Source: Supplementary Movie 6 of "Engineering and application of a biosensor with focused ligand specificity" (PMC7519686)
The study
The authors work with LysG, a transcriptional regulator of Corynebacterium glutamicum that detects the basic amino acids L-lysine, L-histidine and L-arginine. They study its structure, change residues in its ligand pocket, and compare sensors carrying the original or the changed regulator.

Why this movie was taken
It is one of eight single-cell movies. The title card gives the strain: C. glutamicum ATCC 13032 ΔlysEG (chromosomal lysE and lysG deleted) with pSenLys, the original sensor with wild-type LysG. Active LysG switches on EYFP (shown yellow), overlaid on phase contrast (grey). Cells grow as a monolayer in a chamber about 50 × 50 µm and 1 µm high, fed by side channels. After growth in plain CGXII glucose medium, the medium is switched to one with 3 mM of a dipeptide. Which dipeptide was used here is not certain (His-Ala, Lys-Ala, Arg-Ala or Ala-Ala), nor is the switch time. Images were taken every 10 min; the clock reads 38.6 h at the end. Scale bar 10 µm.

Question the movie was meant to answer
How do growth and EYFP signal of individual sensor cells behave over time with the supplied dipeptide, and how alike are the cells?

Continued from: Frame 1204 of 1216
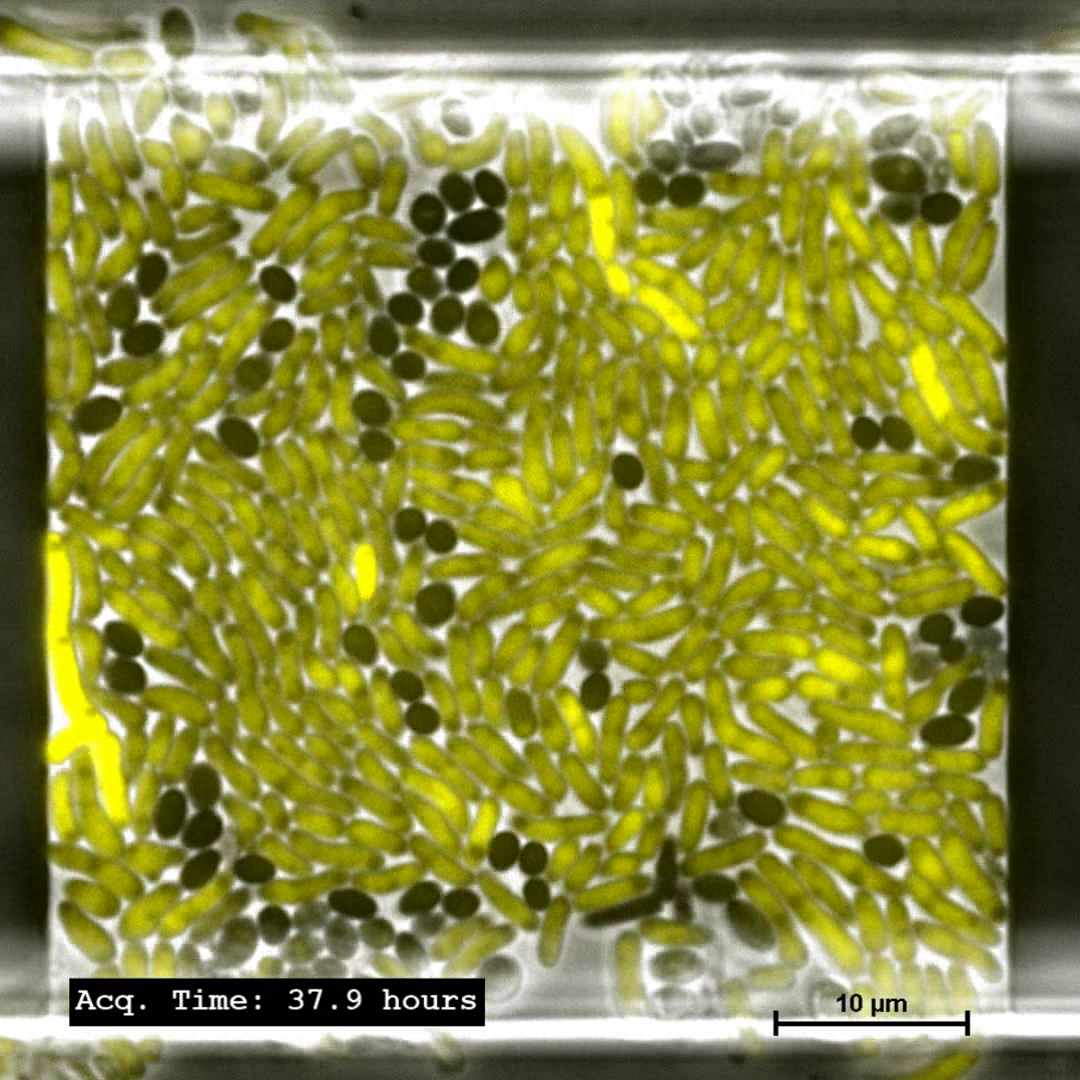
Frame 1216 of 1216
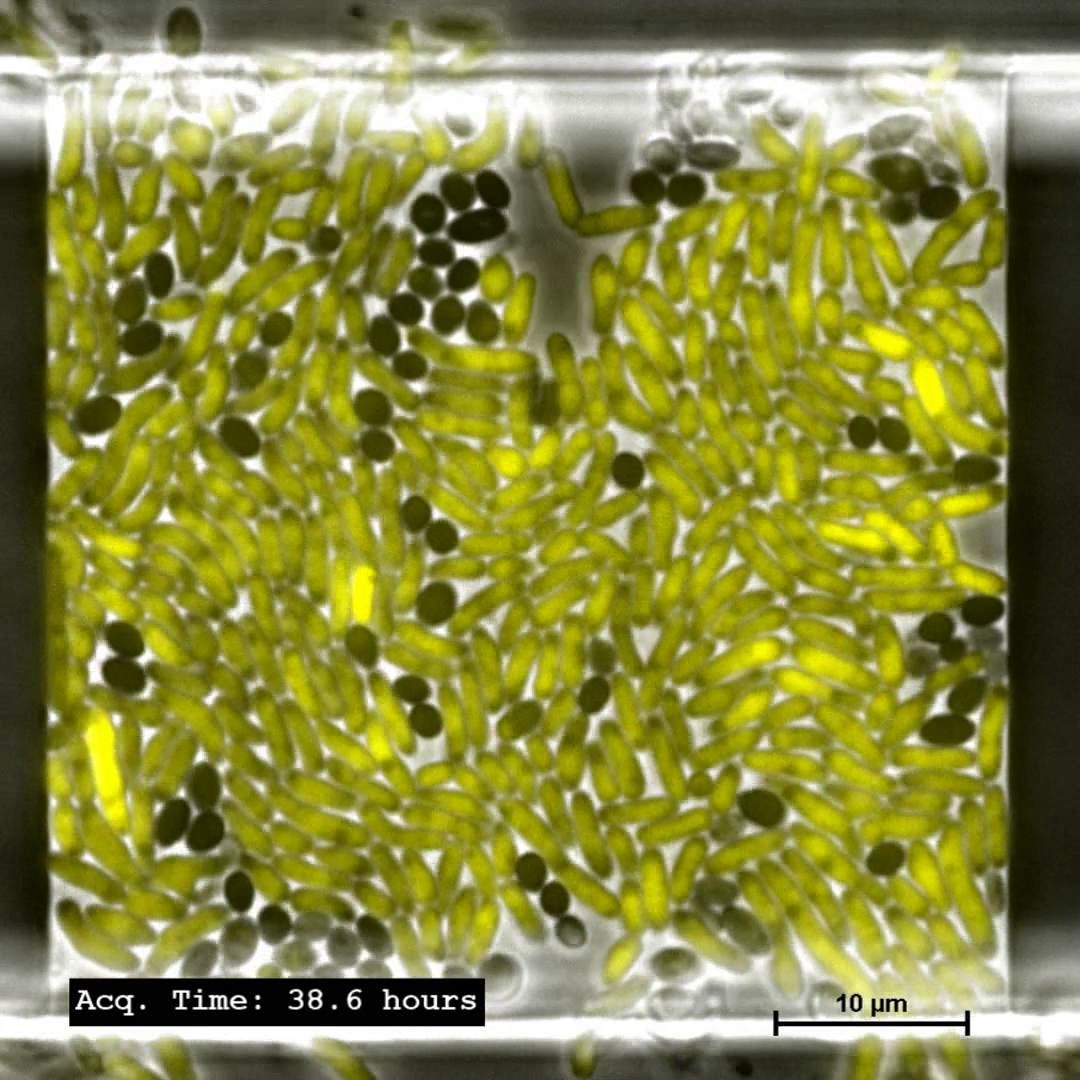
The arginine-loaded sensor population ends still growing and outputting moderate EYFP almost 24 h after the switch, but its bright cells remain fragile and varied. In the branched lineage by the side wall, most of the structure drops from saturated EYFP to about its neighbours' level by 38.2 h and dims further by 38.6 h, leaving one bright rod about 6 µm long. A single shared cytoplasm should have lost its EYFP throughout, so at least one closed septum protects the surviving rod. The affected part stays in place as it dims, making lysis likelier than washout. Ordinary cells are lost too: by 38.2 h two short, thin dark rods lie in the interior among cells that were all fluorescent at 37.9 h. By the opposite wall, a bright cell appears to divide into two hinged sisters, while the short interior one stays undivided.

Packed cells also give way: bright cells slide into a channel, then a gap opens behind them by 38.6 h. Some dark cells by the other channel leave too, while most interior ones stay put, unlit and undivided. EYFP therefore reports a broadly shared arginine response, but neither growth nor survival reliably follows its brightness.

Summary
LysG senses intracellular basic amino acids and drives *eyfp*; without LysE, these cells lack their main exporter for lysine and arginine. On glucose medium they grew exponentially to 5.7 h, doubling about every 1.4 h with no visible EYFP, so LysG was probably mostly unliganded. The chamber was full by about 9.4 h, and interior cells became shorter, probably through nutrient limitation. A few cells glowed faintly before the switch.

The medium changed to Arg-Ala at about 14.7-15.2 h. EYFP became just visible across the monolayer by 15.6 h, consistent with peptide uptake, cleavage and arginine build-up. Between about 15.9 and 17 h the population diverged: most cells kept brightening as growing rods, while a minority levelled off at low EYFP, grew plump and stopped dividing. Growing rods displaced many dim cells, whose share fell from about a quarter at 20.9 h to about 6% at the end. Most rods then held moderate EYFP, suggesting that synthesis nearly balanced dilution. Rare lineages became very bright, and some cells lost their EYFP within 20-40 min, almost certainly by lysis in the clearest case.

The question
The movie answers this partly. Sensor cells are uniformly almost dark before Arg-Ala (frames 277 and 586), respond within at most 0.9 h (frame 601), then become heterogeneous: mostly moderate, growing rods, a dim arrested minority and rare very bright cells (frames 745, 898 and 1216). One very bright lineage still divided every 1.3-1.4 h, as fast as before the switch, but crowding and washout prevent a reliable growth rate for the population, so mild inhibition cannot be excluded. In the companion Ala-Ala movie of the same strain EYFP barely rises, so the response is to arginine rather than alanine. EYFP reports the shift in most cells, but not a precise arginine level per cell.

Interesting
1. Dim, plump cells first respond, then stop making EYFP and dividing for many hours. Their arrest is fairly certain, its cause is not. Similar cells appear in the companion Lys-Ala movie and with the pSenHis sensor on Arg-Ala, but are essentially absent with His-Ala or Ala-Ala. Arrest therefore seems to follow the two amino acids that LysE exports, suggesting overload, though each condition is one chamber. A viability dye and restored LysE would test this.

2. Cells become larger and fewer after the switch: interior cell area rises about 40% by 17.2 h, then changes little. The change is clear. Lys-Ala gives a smaller increase, whereas Ala-Ala and His-Ala give little or none, so simple relief of a nutrient shortage is unlikely and a delay in division by arginine is likelier. Arg-Ala given to uncrowded cells, with and without LysE, would test this.

3. Very high EYFP accompanies different fates: repeated division, unseparated chains, staying short, or abrupt signal loss. A bright two-cell chain turned dark in place between 32.6 and 32.9 h, but moderate cells probably lyse too, so brightness is not shown to cause death. A membrane-integrity dye, septum labelling, plasmid copy-number reporting and restored LysE would show whether arginine overload causes damage or merely accompanies it.

